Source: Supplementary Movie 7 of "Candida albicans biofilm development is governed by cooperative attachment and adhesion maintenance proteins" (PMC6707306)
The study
The authors pass the fungus Candida albicans through a flow chamber at a shear force of 0.8 dynes/cm2, close to that of saliva, and film cells on the chamber surface. They compare wild type with knockouts of putative adhesins and regulators, measuring attachment, detachment and biomass.

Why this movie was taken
It shows the Δefg1 strain, which lacks Efg1, a transcription factor that regulates several adhesin genes. Single-panel dark field, no fluorescent marker: cells appear bright on black, and summed brightness is used as biomass. Flow is from right to left. From 0 to 2 h the medium carries cells (1×10^6 per ml) and is recirculated, one image every 2 min; from 2 h the incoming medium is cell-free, one image every 15 min. The slide is at 23 °C. The printed clock is in hours; the first and last usable frames read 0.00 h and 13.25 h. Red scale bar 50 µm.

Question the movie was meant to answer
How do cells lacking Efg1 behave on the surface under flow, in number, form and position, while cells are being supplied and afterwards?

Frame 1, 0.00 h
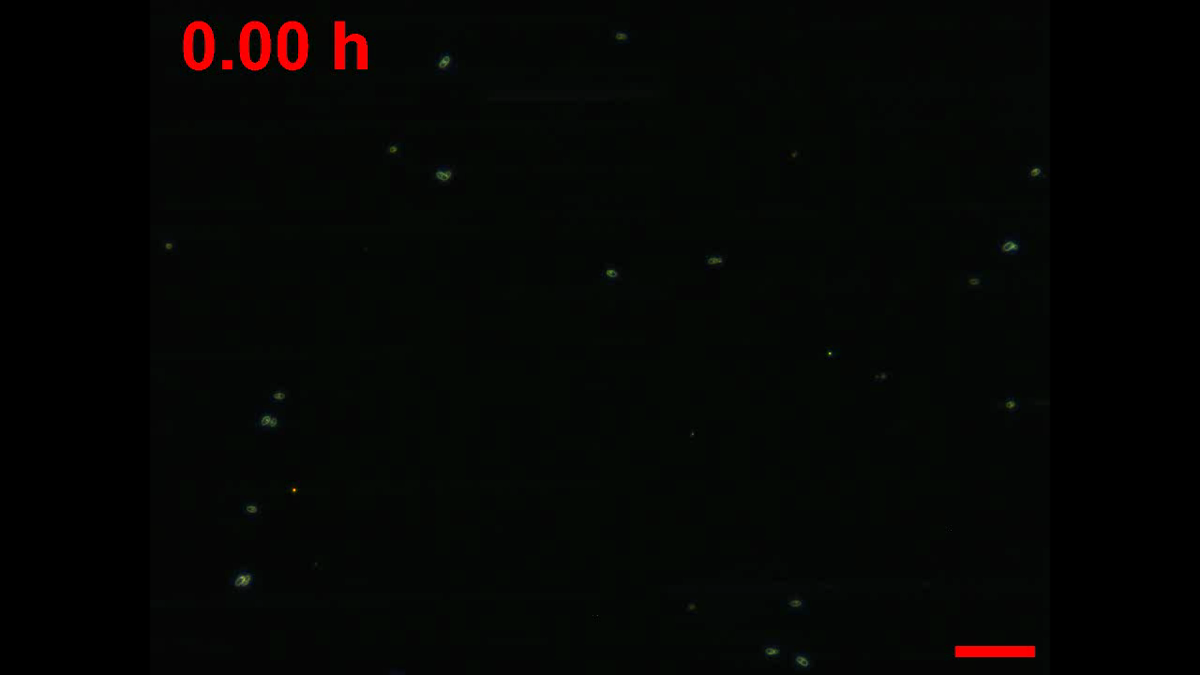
Candida albicans yeast are starting to settle on a bare chamber surface while suspended cells stream past. In wild type, a yeast touching a surface is held by mannoprotein adhesins in its wall, such as the Als family, at first through weak bonds that must resist the drag of flow. Held cells can then bud or extend hyphae, which display further adhesins (Als3, Hwp1) and knit the biofilm together. Efg1 is a central switch in this programme, driving both filamentation and several adhesin genes, so its loss could weaken initial capture, later retention, or both. Supplying cells for 2 h and then withdrawing them helps separate these: arrival can dominate early, while later gains must come mainly from growth, set against detachment.

Colonisation is now minimal. About twenty compact bodies scatter light sharply, so they barely moved during the exposure; one frame cannot show whether they are bound firmly. Most are a few micrometres across and round to oval, some apparently doubled, probably mother and bud, and none bears a filament. The smallest specks may be debris or defocused cells. Faint streaks along the flow axis are probably suspended cells passing by. Most of the surface is empty, leaving ample room for attachment.

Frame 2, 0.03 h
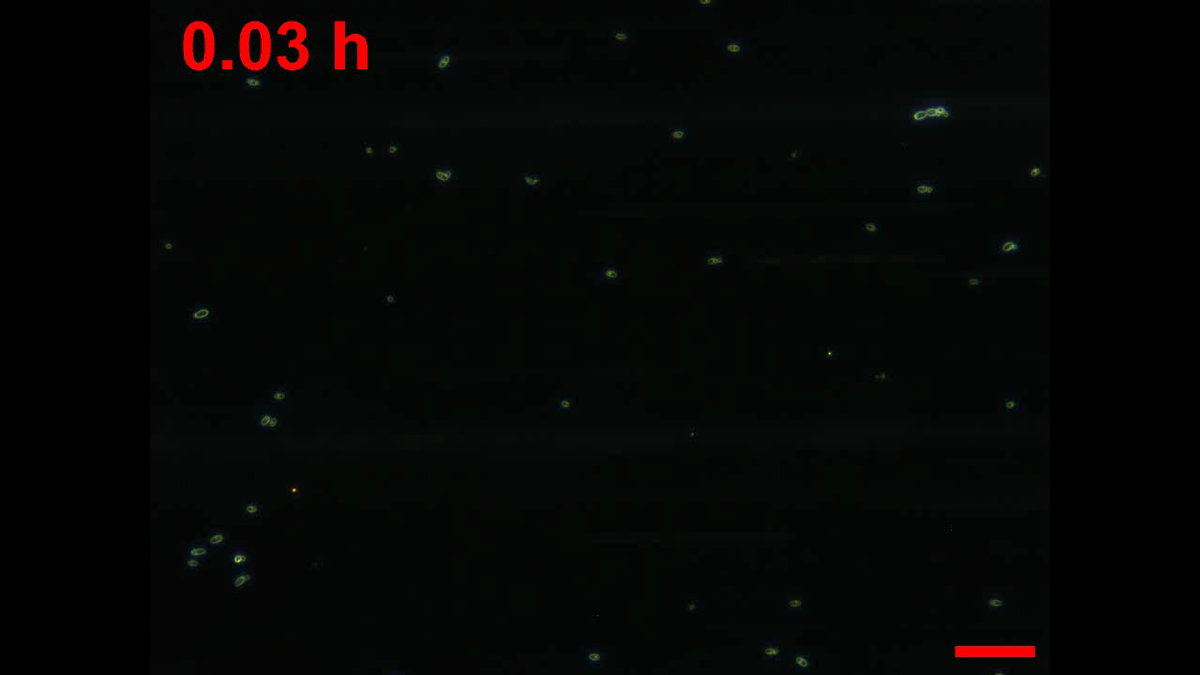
Cells lacking Efg1 are being captured from the flow quickly. In two minutes about 17 or 18 new bodies have appeared on the surface, nearly doubling the number of cells, and almost everything present at the start is still in its original place. *C. albicans* needs an hour or more to bud a full daughter, probably longer at 23 °C, so this gain must be arrival, not division. Losing Efg1 therefore does not abolish initial capture. Other wall adhesins or nonspecific contacts presumably suffice to resist the drag, at least for minutes. Without wild type alongside, this movie cannot say whether capture is slower than normal.

The arrivals are round to oval yeast, some budded, plus one short chain of joined cells that must have formed in suspension, probably because mother and daughters did not separate. Several newcomers landed near one another and near earlier settlers, perhaps through a shared clump or local flow, though chance could explain it. No filament is visible.

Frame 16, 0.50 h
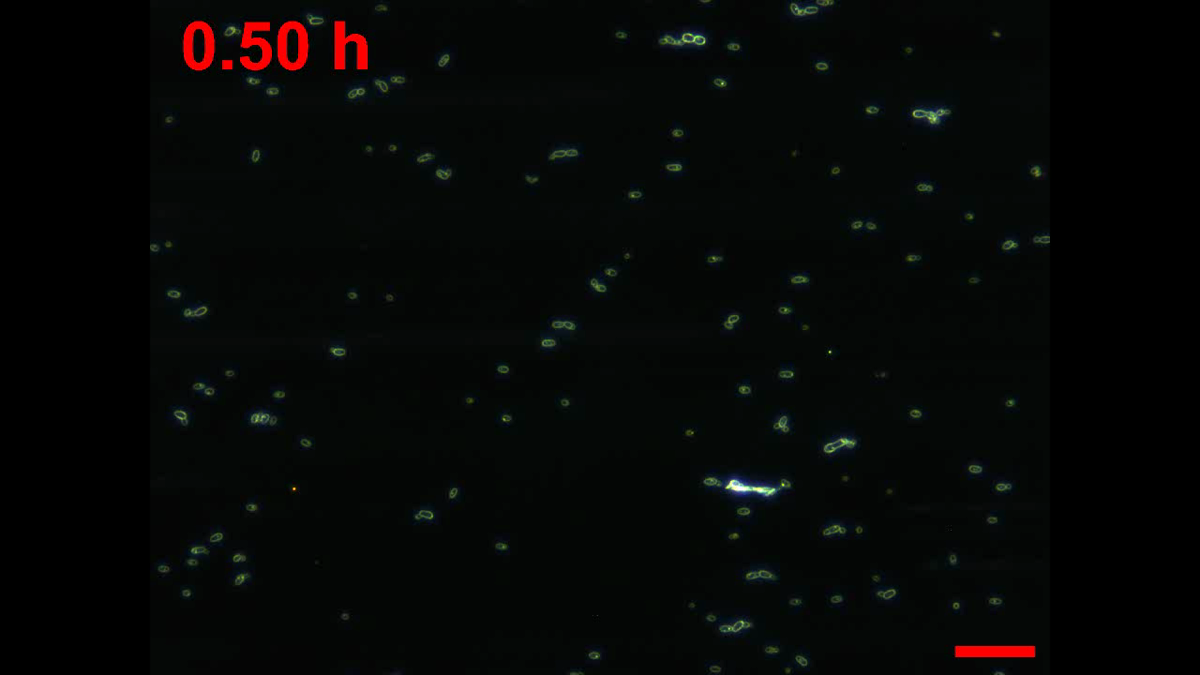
Cells lacking Efg1 keep accumulating by capture and, so far, hold on: attached bodies have roughly tripled to over a hundred, while nearly all those seen at 0.03 h remain in place. Early retention under this shear therefore does not depend on Efg1, presumably because other wall proteins or nonspecific contacts can hold compact yeast. Net capture averages about two to three bodies per minute, slower than the initial burst. Bare surface is still plentiful, so crowding is an unlikely cause; a start-up transient or fewer suspended cells are possible.

Some cells arrive already joined. A dense aggregate about 35 µm long appeared whole between 0.33 and 0.43 h, lying along the flow just upstream of an attached cell that may have stopped it. Several small groups also gained members too quickly for division, suggesting cell–cell adhesion or local trapping. Elsewhere cells remain yeasts, budded pairs or short chains without clear hyphae; the aggregate is too bright to resolve.

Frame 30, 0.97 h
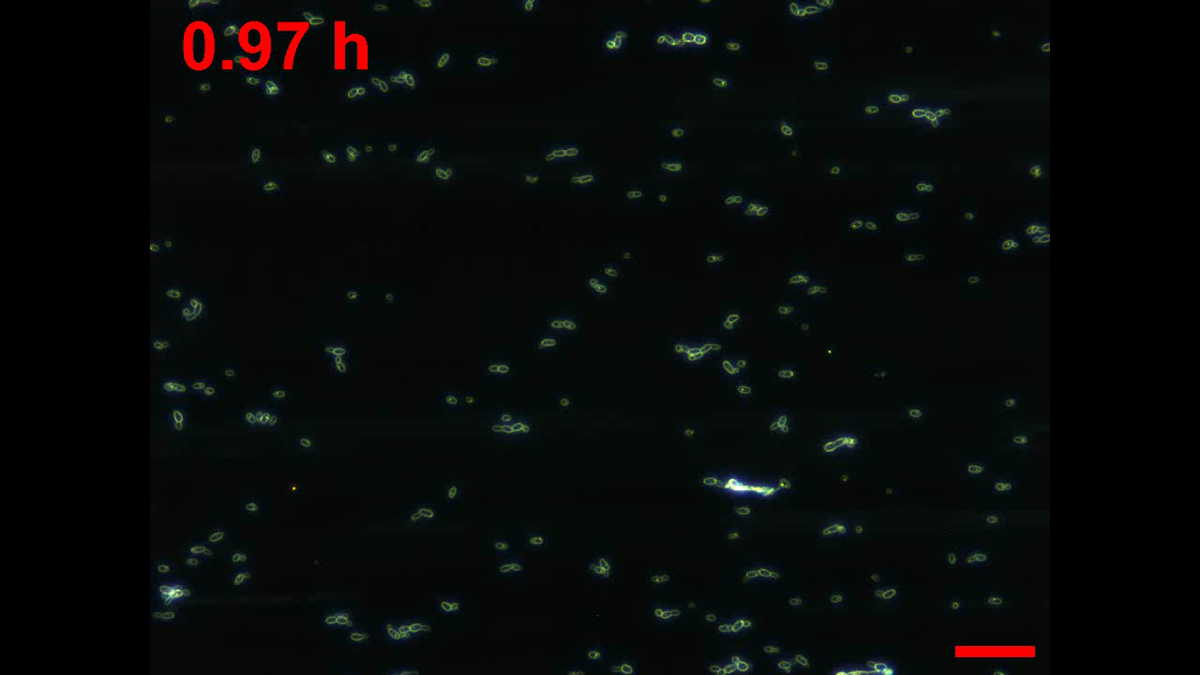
Cells lacking Efg1 continue to colonise by capture, but contact does not always mean firm attachment. Attached bodies have risen by roughly a third, a slower net gain than before, and many arrivals are multicellular: several clumps joined between 0.80 and 0.90 h, far too fast for division. Most earlier settlers stay put.

Some newcomers settle only provisionally. One budded yeast shifted slightly downstream and turned along the flow before holding. A small clump beside a pair slid about 12 µm downstream, and another, present at 0.73 h, was gone by 0.80 h. Drag probably breaks a few weak bonds until the clump rolls off or finds better contacts; clumps reach further into the flow and so feel more force. This qualifies my earlier view of secure retention.

A few buds seem to enlarge gradually, suggesting growth has begun at 23 °C. Cells remain yeasts and short chains; one curved, elongated group is ambiguous, but no clear hypha is visible.

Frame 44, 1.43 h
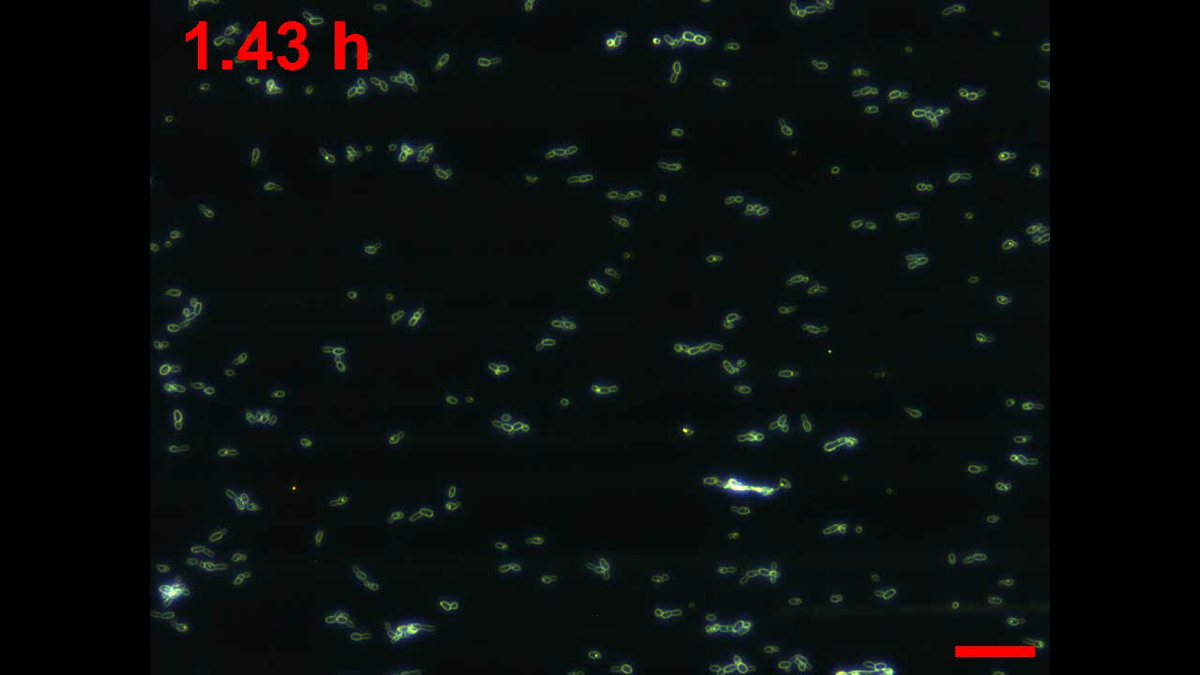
Cells lacking Efg1 are still colonising mainly by capture, at roughly the same net pace as in the last interval: attached bodies have risen by about a quarter, while most earlier settlers have kept their places. Some contacts still fail. A joined pair resting on open surface at 1.20 h was gone by 1.27 h, so its bonds probably never strengthened enough to resist drag.

Capture also enlarges existing groups. Yeasts appeared beside a budded cell by 1.27 h, and a brighter clump sat just downstream of it by 1.37 h. Cell–cell adhesion or sheltered flow could explain these gains. The reverse also happens: a chain of elongated yeasts near the middle of the field carried one cell lying alongside it, which shifted and was gone by 1.30 h, leaving a single row along the flow. That cell was probably held only by its neighbour, while the row kept its own contacts with the surface.

Several stationary mothers carry longer buds, supporting slow yeast-form growth. No clear hypha is visible, consistent with the loss of Efg1, though it is still early at 23 °C.

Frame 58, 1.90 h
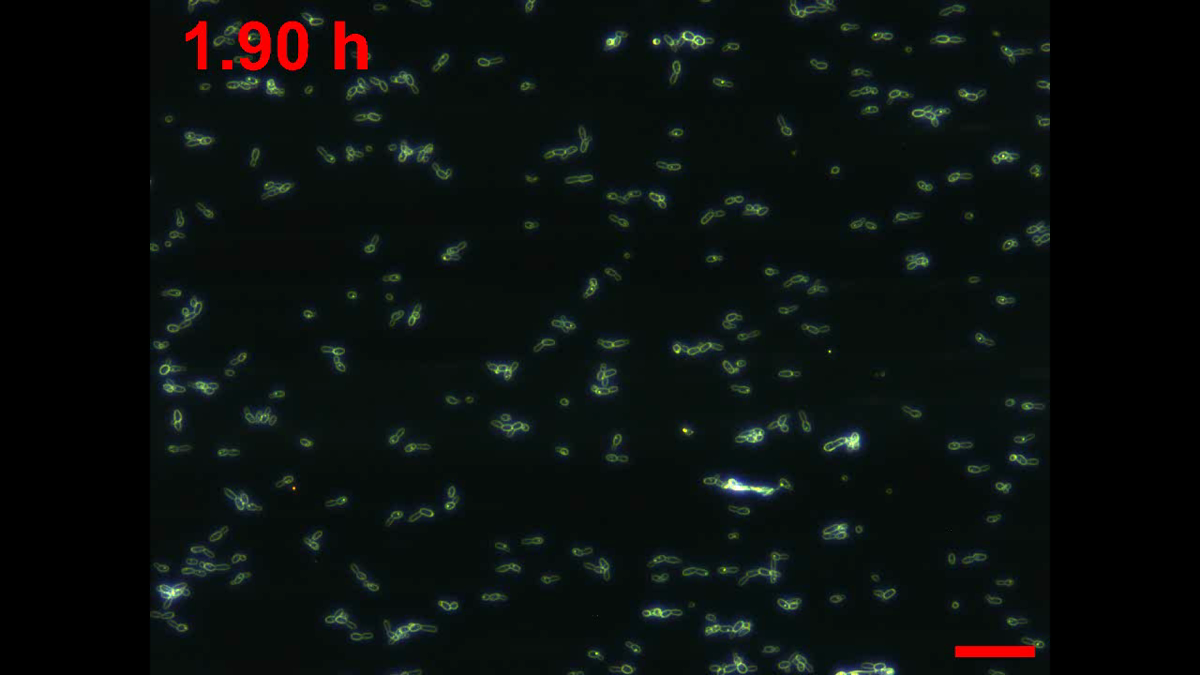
Cells lacking Efg1 are still being captured as the supply phase nears its end, with roughly two dozen new bodies or enlarged groups and few losses among earlier settlers. Many arrivals land on or beside attached cells although bare surface is plentiful, supporting cell–cell adhesion or local sheltering as a trap.

That trap holds unevenly. A dense clump on a budded cell upstream of the long aggregate at 1.50 h was gone by 1.60 h, leaving its host in place; a smaller cluster then joined the same host by 1.67 h and stayed. Another clump, present by 1.60 h, shed much of its mass by 1.83 h but left a few cells behind. Drag therefore probably broke cell–cell contacts more readily than the host's bond to the surface.

Some buds have lengthened slightly in place, consistent with slow growth, but all resolvable cells remain yeasts or short chains, without clear hyphae.

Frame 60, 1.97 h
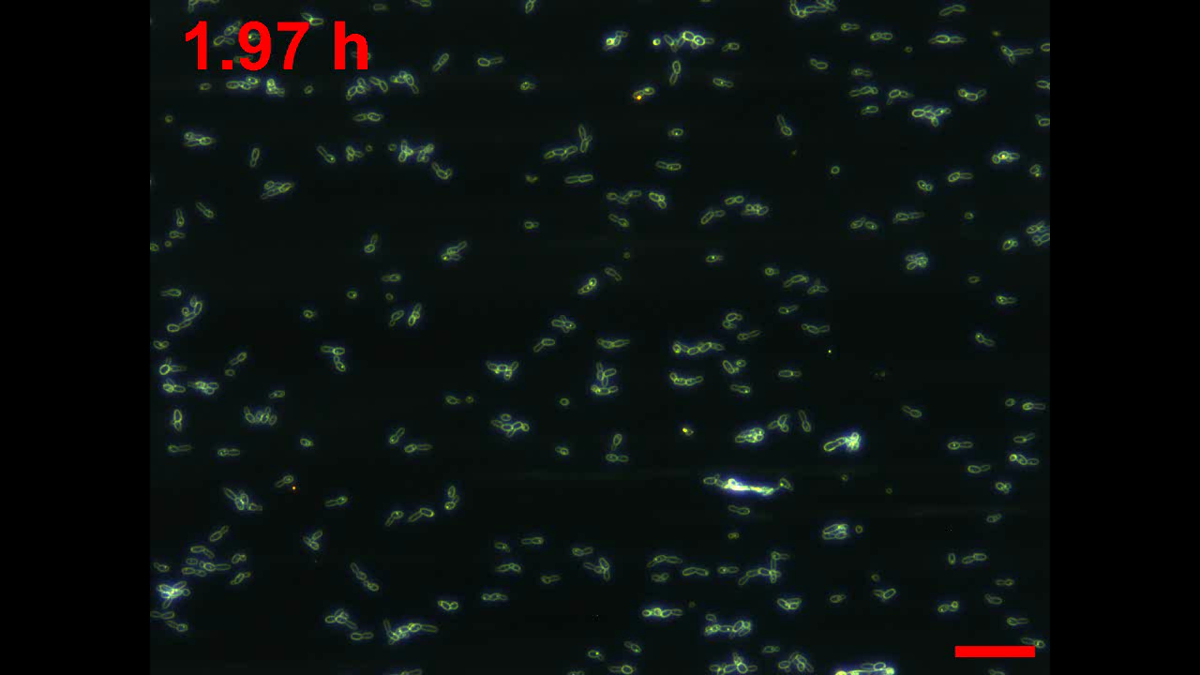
Cells lacking Efg1 are still being captured just before the supply ends, and almost every earlier settler has kept its place. A chain of about four joined yeasts, roughly 20 µm long, appeared on open surface by 1.93 h and was still there at 1.97 h. A budded pair landed upstream of the middle of the field by 1.97 h, and a small settler near the lower edge of the field seems to have gained a neighbour. Four minutes is far too short for division, so the chain must have formed earlier, probably because daughters stayed joined after budding.

One small group tilted further toward the flow axis without leaving, as expected if drag pivots it about a remaining contact. Otherwise I see no clear loss.

This is effectively the starting population for the cell-free phase: yeasts, budded pairs, short chains and a few clumps, with much bare surface and no clear hypha. From here, sustained gains should increasingly reflect growth rather than arrival, although cells shed upstream could still resettle.

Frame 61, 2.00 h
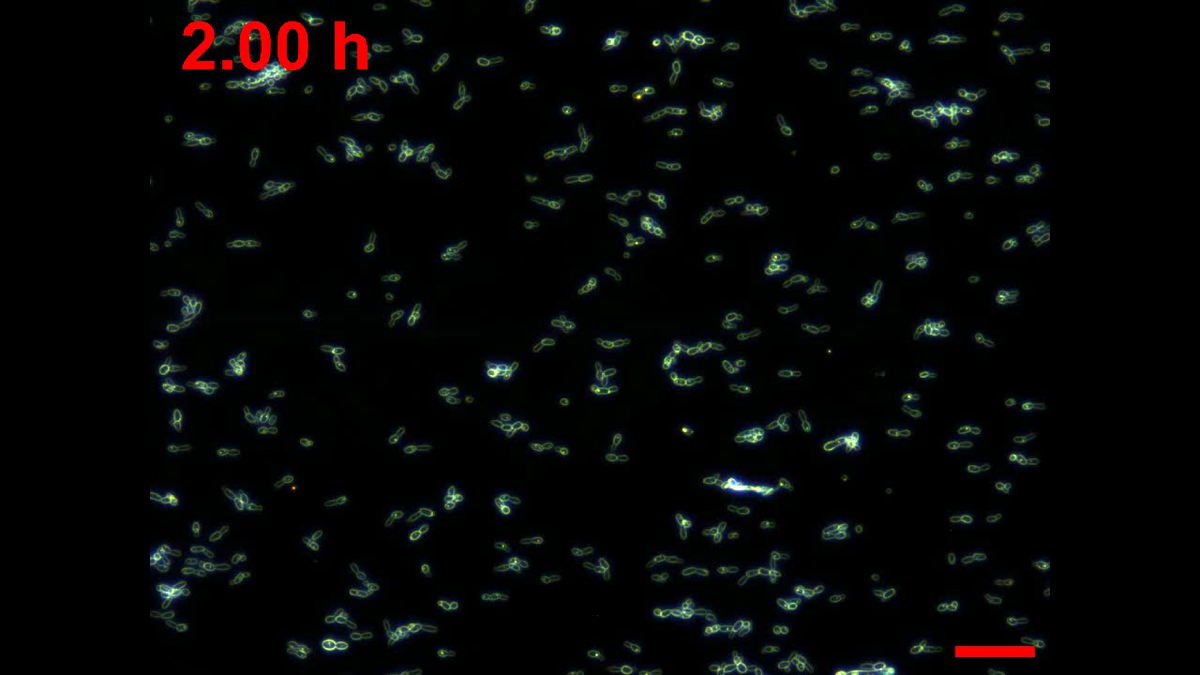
Capture surged at the switch to cell-free medium. Roughly 45 to 50 new bodies or enlarged groups have appeared, about two dozen times more than a typical recent interval would give in two minutes, while nearly all earlier settlers kept their places. Older buds look no longer, so division cannot explain this. The changeover probably briefly slowed or disturbed the flow, letting suspended cells and clumps sink, or flushed in clumps from upstream. The real gap may also exceed the clock's two minutes, since the background darkens abruptly as the second imaging phase begins.

Most arrivals are budded pairs, short chains and clumps. Many sit on bare surface, but others join residents: new yeasts link two separate chains at their downstream ends, and several clusters thickened, again suggesting cell–cell adhesion or shelter. No clear hypha is visible.

This corrects my last note: the cell-free phase starts from this larger population, and newcomers' attachments are untested by sustained flow.

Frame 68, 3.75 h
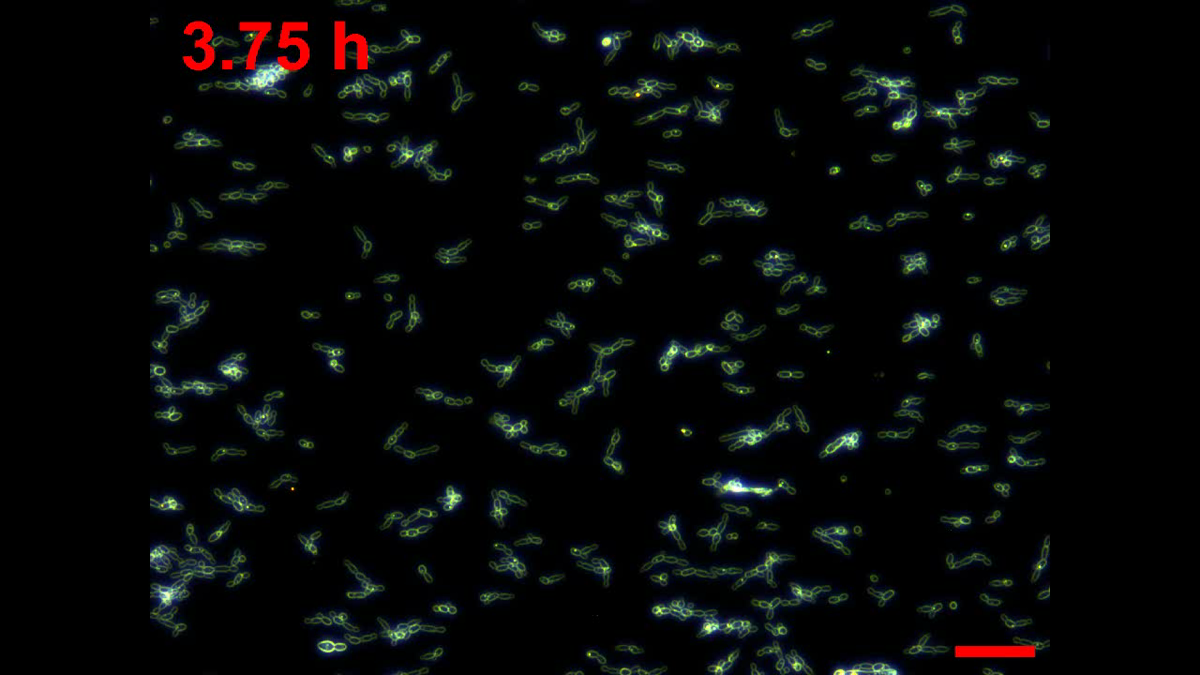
With few cells now arriving, growth in place has become the main source of new biomass, and the outlined cell cover has grown by about a third. Many residents have budded again, turning pairs into chains of three or four, for instance in the upstream half of the field, while most groups, including many that landed during the surge, have kept their places. Those newcomers therefore resist sustained flow reasonably well. Most daughters stay joined, which probably keeps them on the surface through the mother's bonds. Some are elongated, but the junctions are pinched, so these are chains of yeast or pseudohypha-like cells, not clear hyphae.

Detachment continues alongside growth, and once struck locally: between 2.50 and 2.75 h about a dozen pieces vanished from a strip along the upper upstream edge while neighbours just below stayed. A bright clump lodged beside an upstream cluster in the same 15 minutes, too abruptly for budding, and may be a fragment of that loss. The curved chain lost its lower arm between 3.50 and 3.75 h while the rest stayed, again suggesting that cell–cell links can fail before surface bonds.

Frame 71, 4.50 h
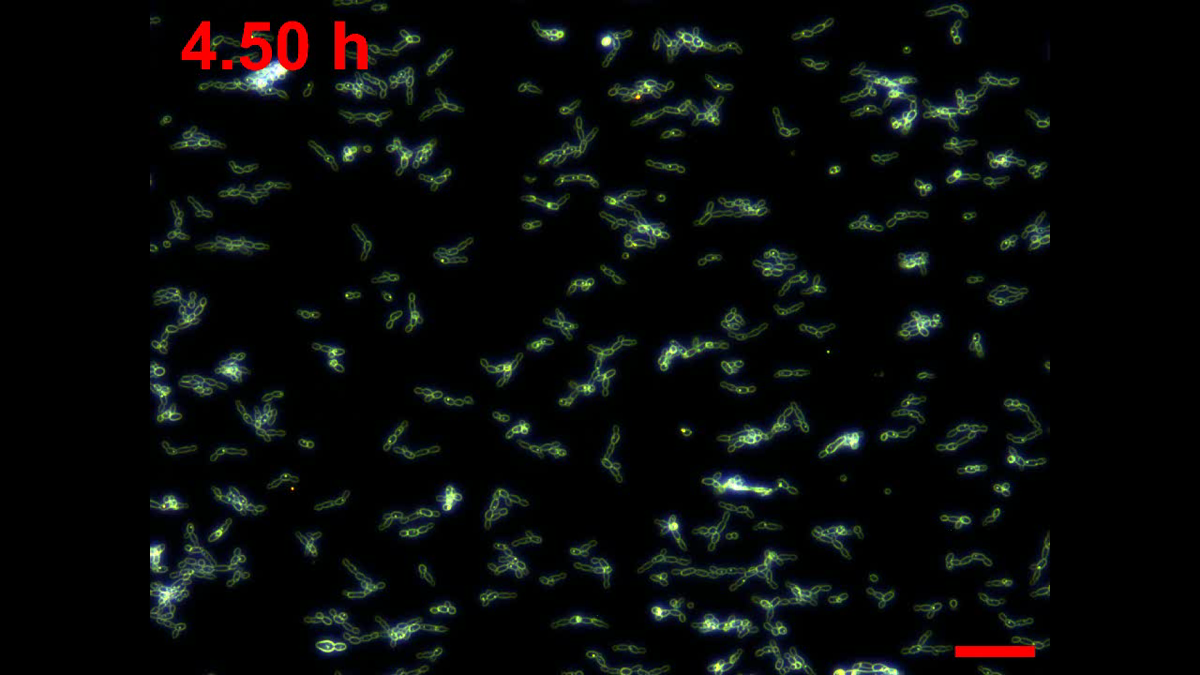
Growth in place still outruns detachment: the outlined cell cover rises by about 13% in 45 minutes, while each 15-minute step removes only about 1% of it. Budding is widespread, such as a pair near the upper downstream edge that became a short chain, but larger clusters also lose pieces.

The breaks are abrupt and usually partial. A cluster downstream of the long aggregate lost most of its middle by 4.00 h, leaving a pair and a smaller group. An upright chain above the centre was gone by 4.25 h, with one round cell at its site. Drag grows with the size of a branched group while its anchors may not, so budding probably loads the weakest links until they fail.

Shed cells may resettle. Between 4.25 and 4.50 h a row near the lower edge lost its upstream part, and a chain about 35 µm long appeared some 75 µm downstream, perhaps including the same fragment. Another branched group swung toward the flow axis without leaving, as if hinged on a few anchored cells. Cells remain yeast or pseudohypha-like, without clear hyphae.

